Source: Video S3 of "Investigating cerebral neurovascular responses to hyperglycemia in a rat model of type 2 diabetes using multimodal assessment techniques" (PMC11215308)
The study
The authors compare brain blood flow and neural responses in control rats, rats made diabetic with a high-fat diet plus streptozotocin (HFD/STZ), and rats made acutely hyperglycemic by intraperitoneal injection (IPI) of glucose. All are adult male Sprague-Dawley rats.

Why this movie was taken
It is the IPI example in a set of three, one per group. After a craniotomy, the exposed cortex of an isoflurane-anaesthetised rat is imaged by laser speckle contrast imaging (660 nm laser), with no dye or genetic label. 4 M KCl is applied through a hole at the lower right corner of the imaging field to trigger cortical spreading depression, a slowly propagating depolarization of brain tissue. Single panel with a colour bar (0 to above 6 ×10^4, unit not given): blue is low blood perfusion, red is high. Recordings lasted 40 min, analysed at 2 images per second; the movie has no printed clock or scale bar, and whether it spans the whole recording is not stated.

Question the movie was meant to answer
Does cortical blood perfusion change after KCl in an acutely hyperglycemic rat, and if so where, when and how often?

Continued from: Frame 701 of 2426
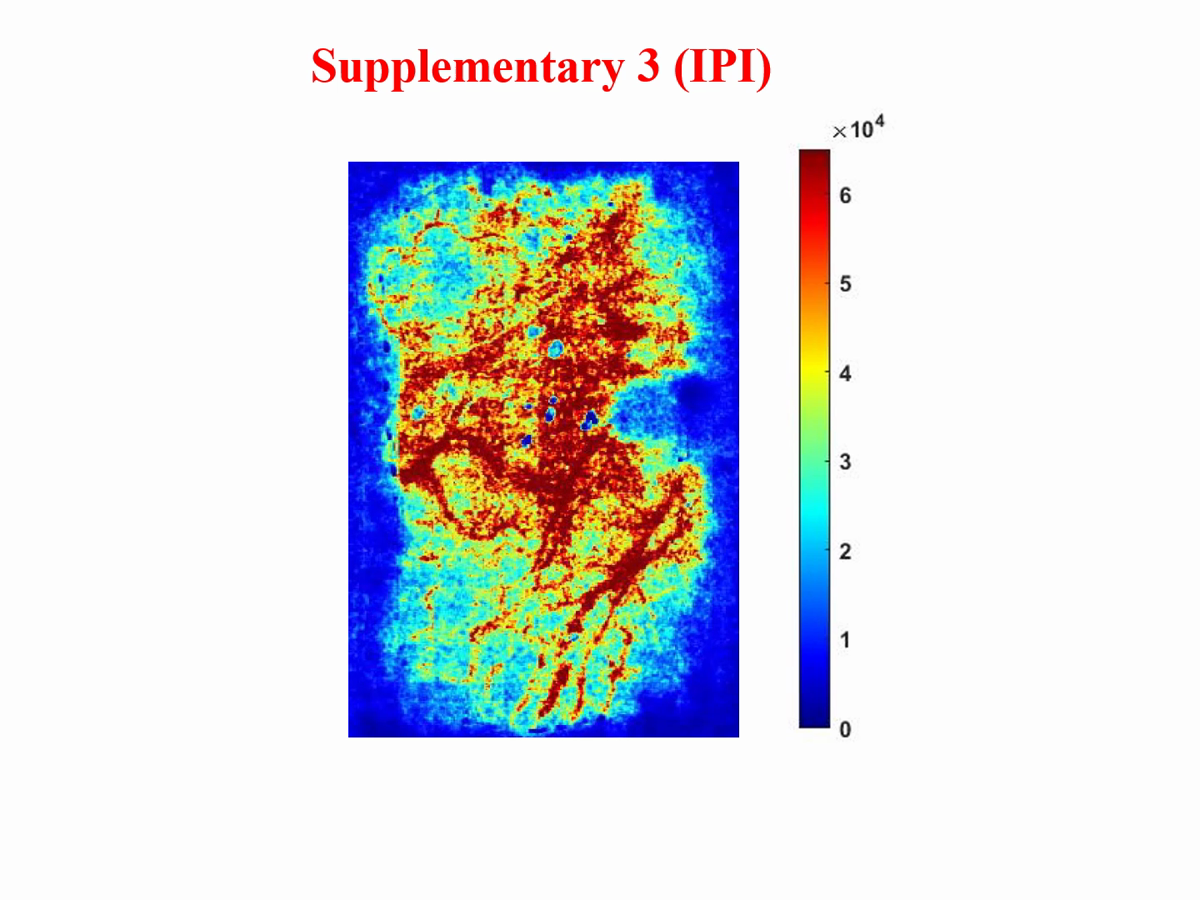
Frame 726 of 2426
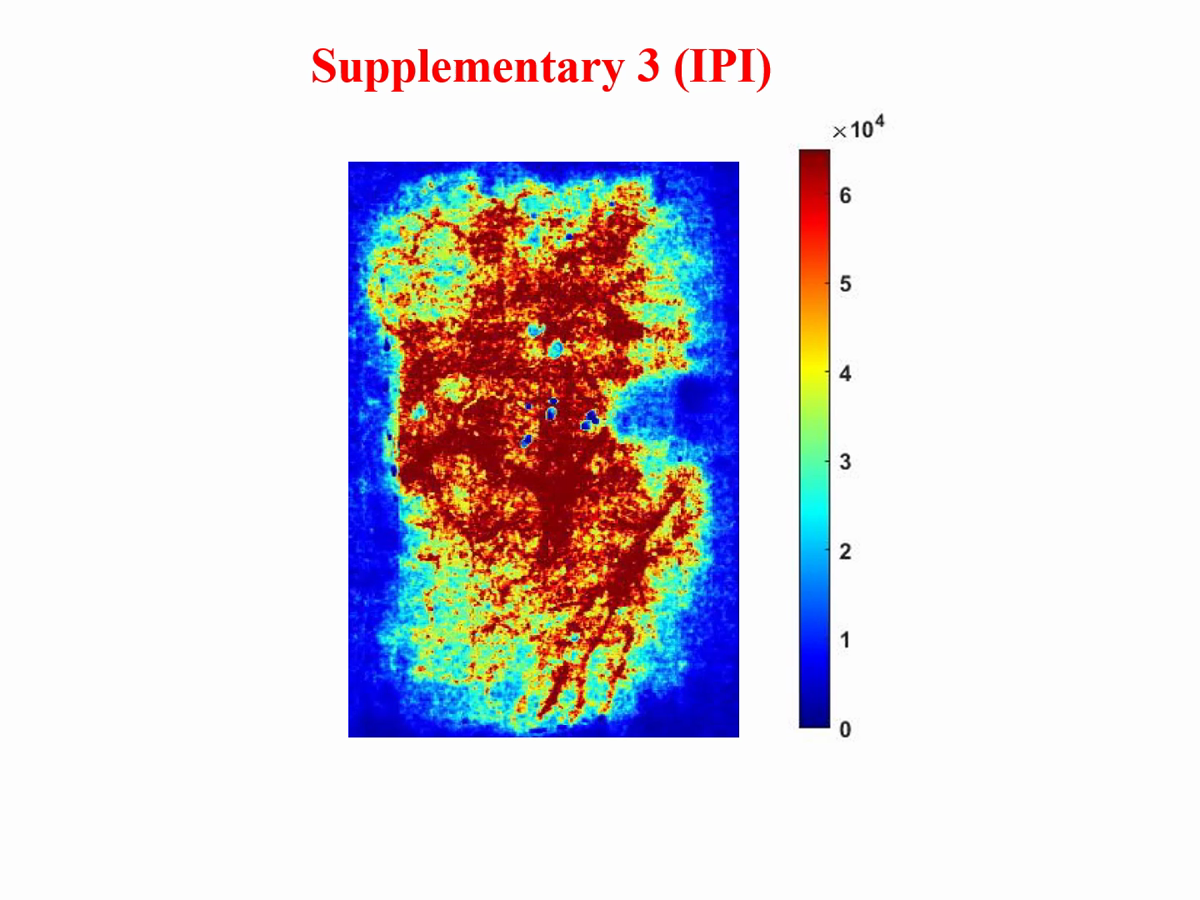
The second hyperemia is now recruiting tissue on several sides of the central cortex, so arterioles beyond the first surge are dilating too. Parenchyma between the limbs of the arching left-central vessel fills until the vessel is nearly lost in it, flow extends into the upper cortex, and the upper-left core climbs to about 3–4 ×10⁴. Lower-left parenchyma also rises, from about 3 to 4 ×10⁴, so its earlier quiet was at least partly delay rather than non-participation.

Tissue flow expands downward from the centre, toward the KCl side, which a simple wave radiating from the KCl would not predict. The depolarization may have taken a curved route, reaching the upper right before the lower cortex, or vessels in the lower cortex, nearest the previous stimulus, may respond more slowly.

The KCl-side vessel, which brightened first, keeps its outer segment steady while its middle course and lowest branches broaden with the tissue around them, so tone is not yet returning there. The right-central patch stays below 2 ×10⁴, leaving its cause unresolved.

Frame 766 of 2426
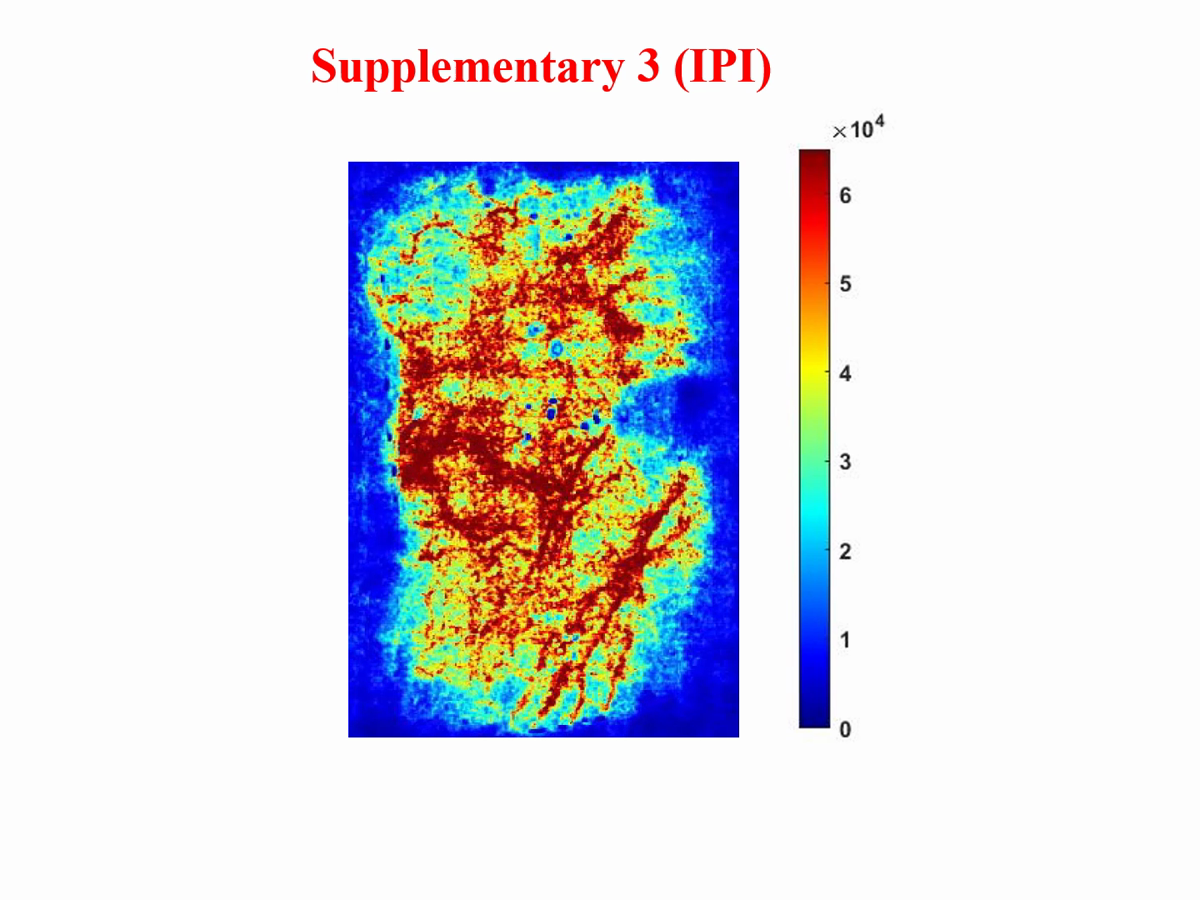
The second hyperemia is passing its peak and receding, first from the tissue it filled early. Central and right-central parenchyma falls from saturation to about 3–5 ×10⁴, most clearly between the central vessel and the large KCl-side branch, so both vessels stand out again. Arterioles there are probably regaining tone as K⁺ is cleared and pump demand eases.

Lower-left parenchyma still rises, to about 4–5 ×10⁴, while the centre falls. This offset supports a travelling response that reached the lower cortex late, rather than a brain-wide pressure change. That tissue peaks lower than it did the first time. In normally perfused young rats, recurrent hyperemias were only slightly smaller than the first (198% against 209% of baseline, PMC6856663), so a weaker wave or reduced local reactivity could both contribute.

The upper-left core slips back to about 3 ×10⁴, so its participation was brief. The left-central arch re-emerges as tissue between its limbs falls, sooner after filling than in the first response. No undershoot is visible.

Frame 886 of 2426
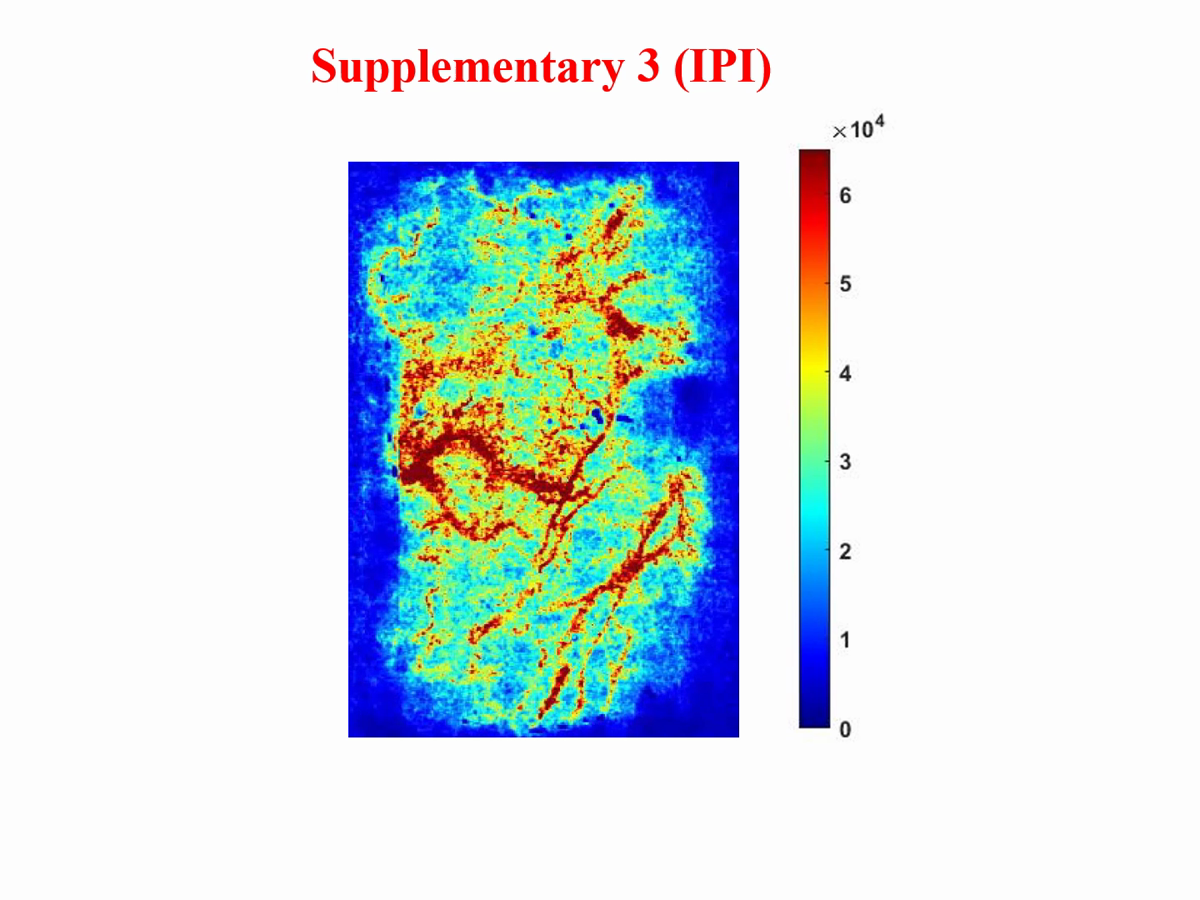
The cortex has come down from its second hyperemia in two phases: a fast fall across most territories, then a long, slow decline. Lower parenchyma, the last to rise, drops quickly from about 4–5 to 3 ×10⁴, so its late response was also brief. Arterioles there have probably regained tone as K⁺ was cleared. The KCl-side vessel and its lower branches thin but remain bright, and the central vessel's fine branches separate from the tissue around them.

Left-central cortex is again the slowest: parenchyma around and above the arching vessel lingers near 4–5 ×10⁴. Because this happens after both responses, a lasting local property, such as dense surface vessels or slower arteriolar recovery, is more likely than chance. The overall decline is quicker than after the first wave, consistent with a weaker depolarization or reduced vasodilation.

Most other tissue still sits modestly above its starting level, with no undershoot or third wave. As the right-central patch shrinks back, the upper stretch of the central vessel, hidden since the first recovery, reappears at full strength and joined to its lower stretch. That fits a layer of fluid or bubbles moving off intact, perfused cortex better than a lasting local ischemia.

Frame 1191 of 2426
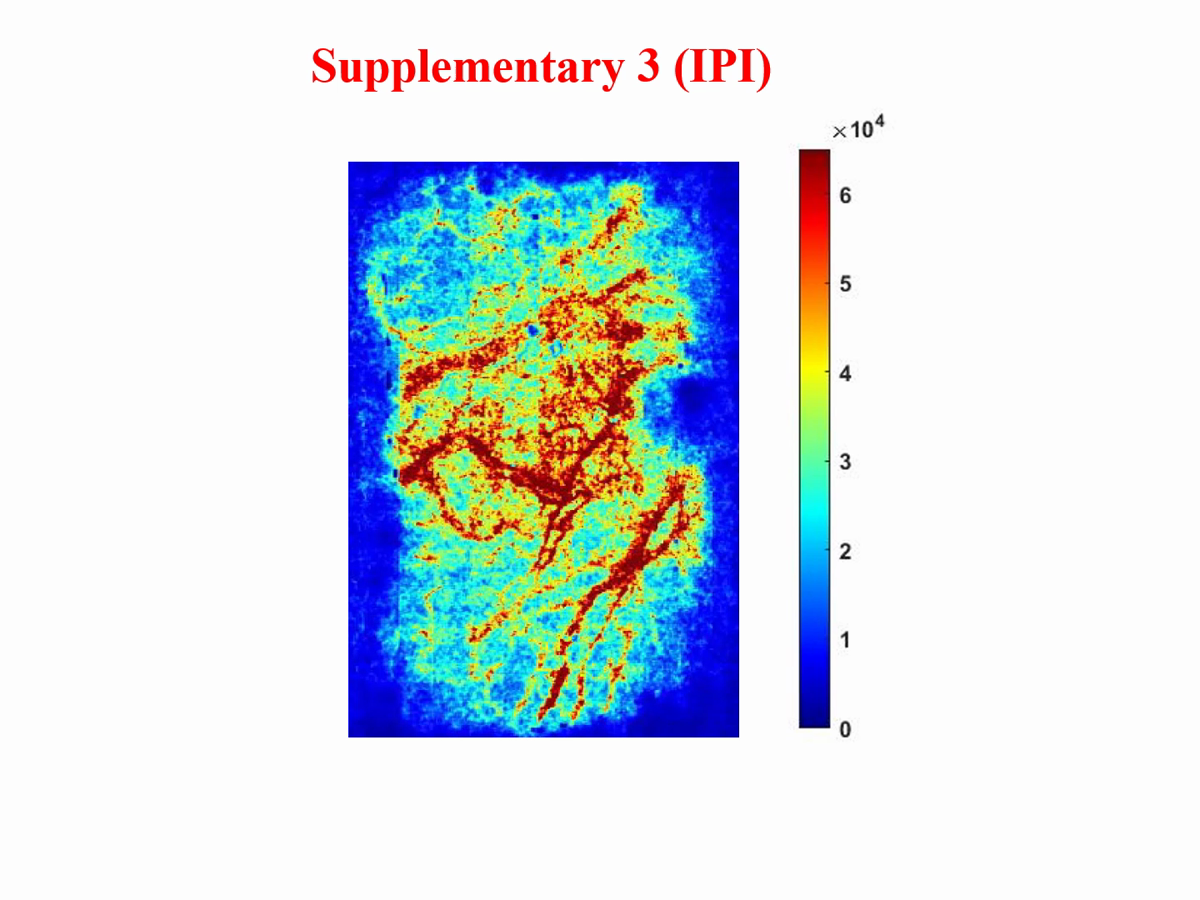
The cortex is mounting a third hyperemia, so tissue near the KCl has probably regained excitability and fired another spreading depolarization. Recovery came first: left-central parenchyma sank slowly to about 3–4 ×10⁴, while most other tissue returned to its starting level.

The KCl-side vessel then widens and the oblique band brightens while most parenchyma stays at rest, and the upper-right vessel segment thins at the same moment. That thinning preceded both earlier surges too; here it is abrupt and deeper, so transient constriction ahead of the wave, or flow diverted to the dilating band, is likelier than continued recovery.

Central and right-central tissue next surges past 6 ×10⁴, while lower parenchyma and the upper-left core stay near 2–3 ×10⁴. This repeats the second wave's route, suggesting a stable path or vascular layout, with arterioles still able to dilate. The gap since the second surge is slightly shorter than the first gap, suggesting lingering KCl retriggers tissue once it recovers. The right-central patch again contracts during the surge.

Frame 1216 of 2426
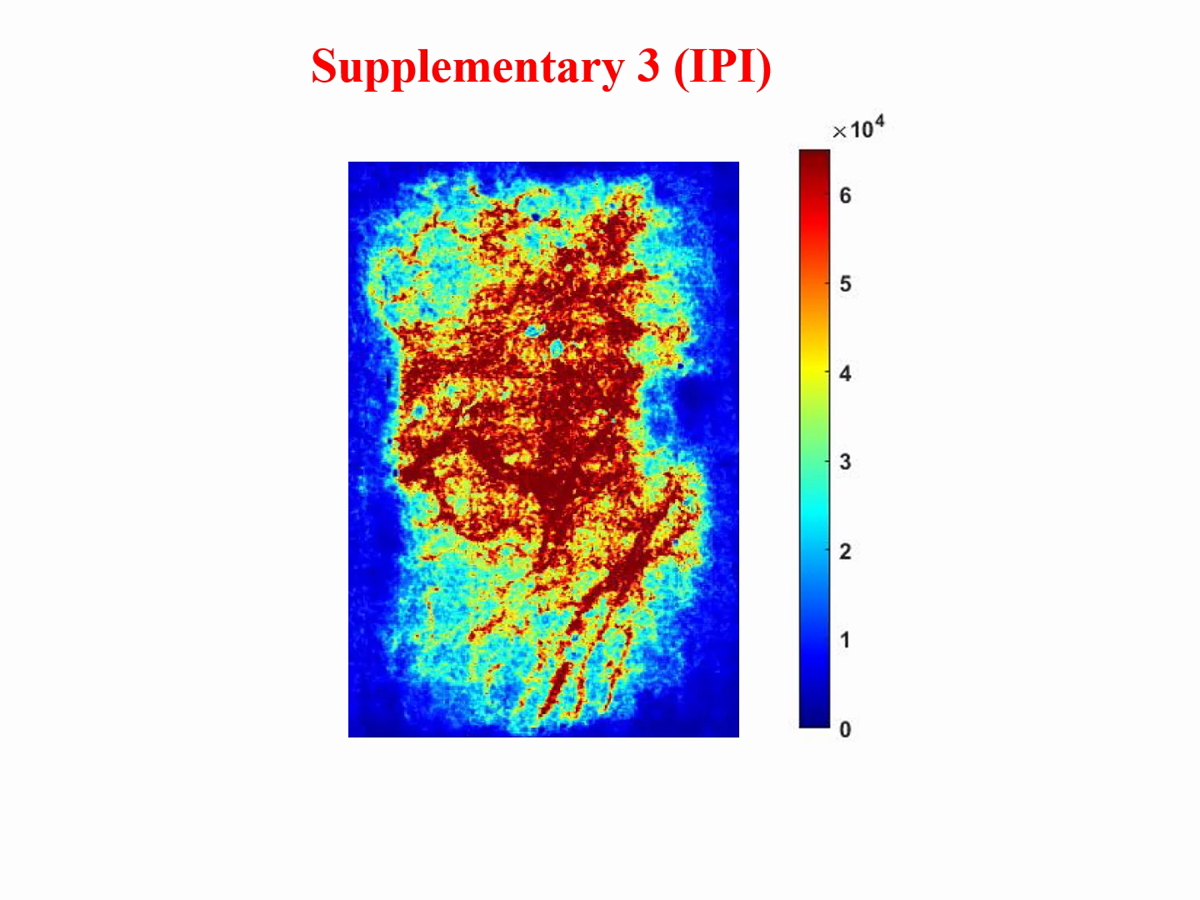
The third hyperemia is spreading from right-central cortex into most of the central and upper-right cortex, so dilation is again reaching the small arterioles and capillary bed as well as the surface vessels. Central parenchyma climbs past 6 ×10⁴ until the oblique band and central vessel nearly merge with it, hiding the true peak; the straight vertical edge within this area is probably an image-processing seam, not a wavefront.

The upper-right segment, thin just before the surge, broadens as tissue around it fills, so any constriction there was brief and reversible. At the upper left, thin vessels strengthen while the core between them stays below 3 ×10⁴, again recruited late.

Flow expands downward from the centre, but most lower-left parenchyma remains near 3 ×10⁴, little changed. The KCl-side vessel's outer segment holds steady while its middle course and oblique lower branch broaden, so vessels there are still dilating as the tissue response approaches. Vascular reactivity has evidently survived two previous surges.

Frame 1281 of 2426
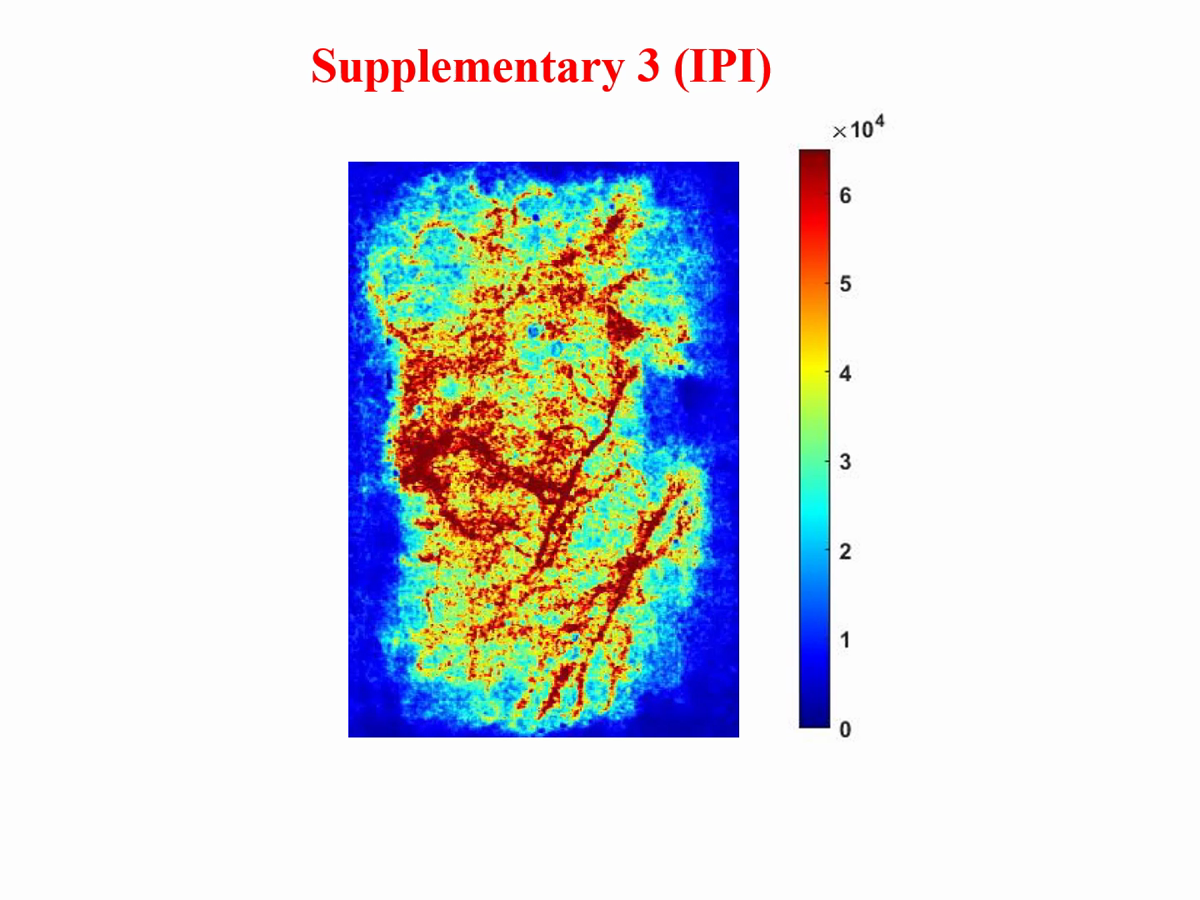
The third hyperemia peaks and begins to recede, with dilation still travelling while early-filled tissue regains tone. Central and right-central parenchyma falls from saturation to about 3–5 ×10⁴, so the central vessel and its fine branches separate again, as ion gradients are probably being restored. Meanwhile the response moves downward: tissue between the central and KCl-side vessels fills first, then that beside the KCl-side vessel, and lower-left parenchyma climbs from about 3 to 4 ×10⁴ last. That repeats the second wave's late, modest recruitment, making a consistent curved route, or a slower vascular response there, likelier than chance.

The KCl-side vessel's outer segment stays strong while the neighbouring tissue fills, then narrows as that tissue recedes, as expected if both regain tone together.

The upper-left core reaches nearly 4 ×10⁴, about double its level before this surge, and falls back on much the same schedule as its neighbours. Left-central cortex around the arching vessel again stays high longest. No territory shows a clear undershoot.

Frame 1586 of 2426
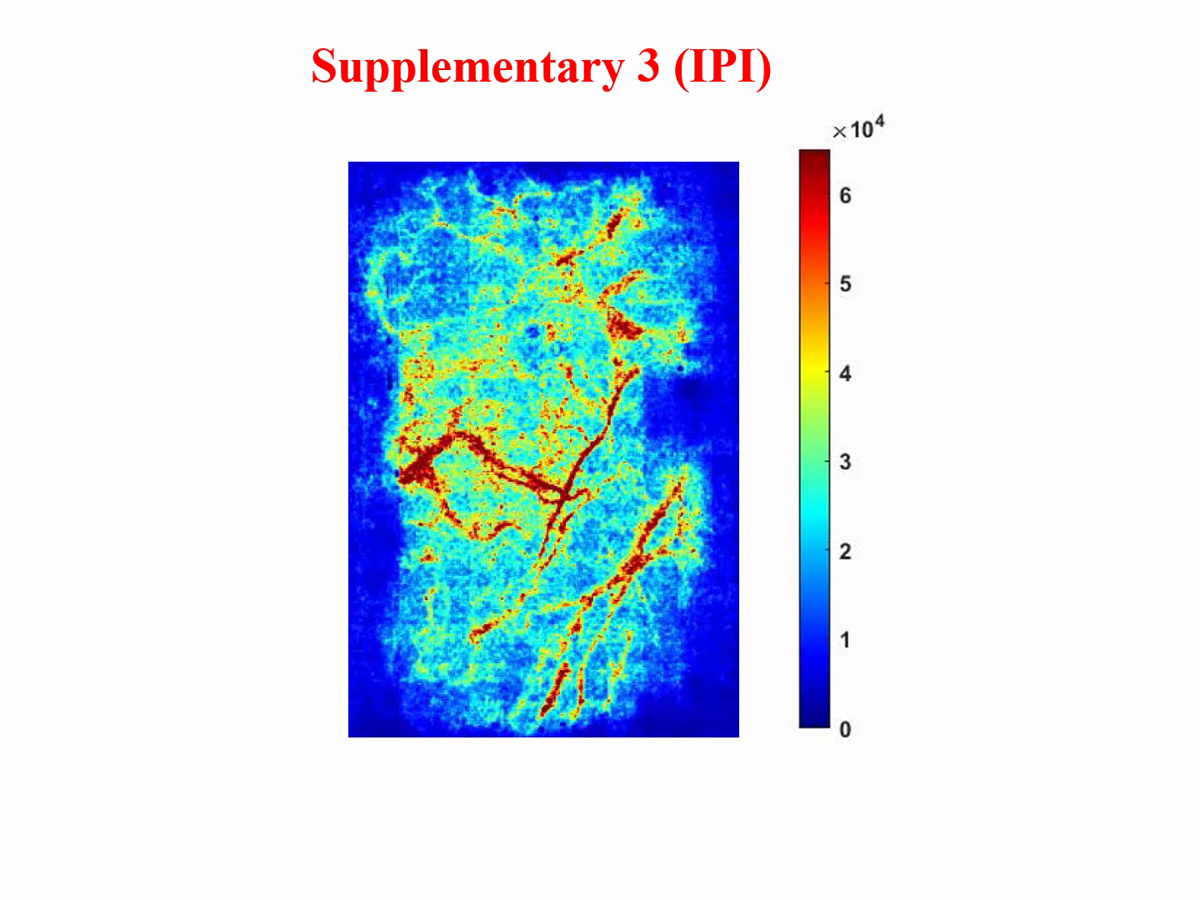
The cortex is recovering from its third hyperemia in the same two phases as before: a quick collapse of tissue flow, then a long, slow decline. Lower parenchyma, the last to fill, falls early from about 4 to 2–3 ×10⁴, and the oblique band thins and breaks up. Arterioles there have probably regained tone as K⁺ was cleared and pump demand eased.

Left-central cortex is again slowest, drifting down to about 3 ×10⁴ while the arching vessel stays saturated. Three repeats make a fixed property of that territory, such as its vessel layout or slower arteriolar recovery, the better explanation.

Territories now end on different sides of their resting flow. Typical tissue is back at its starting level, left-central cortex stays well above it, and cortex along the KCl-side edge lies about 15% below. That edge may be entering a mild undershoot, but the unperfused margin beside it dims too, so optical drift could contribute. The upper-left core, near 1.8 ×10⁴, is above its start. No fourth surge appears, and the time since the third is still shorter than the earlier gaps, so this quiet does not show that excitability is lost. The low right-central patch broadens again as surrounding flow falls, as after the first response.

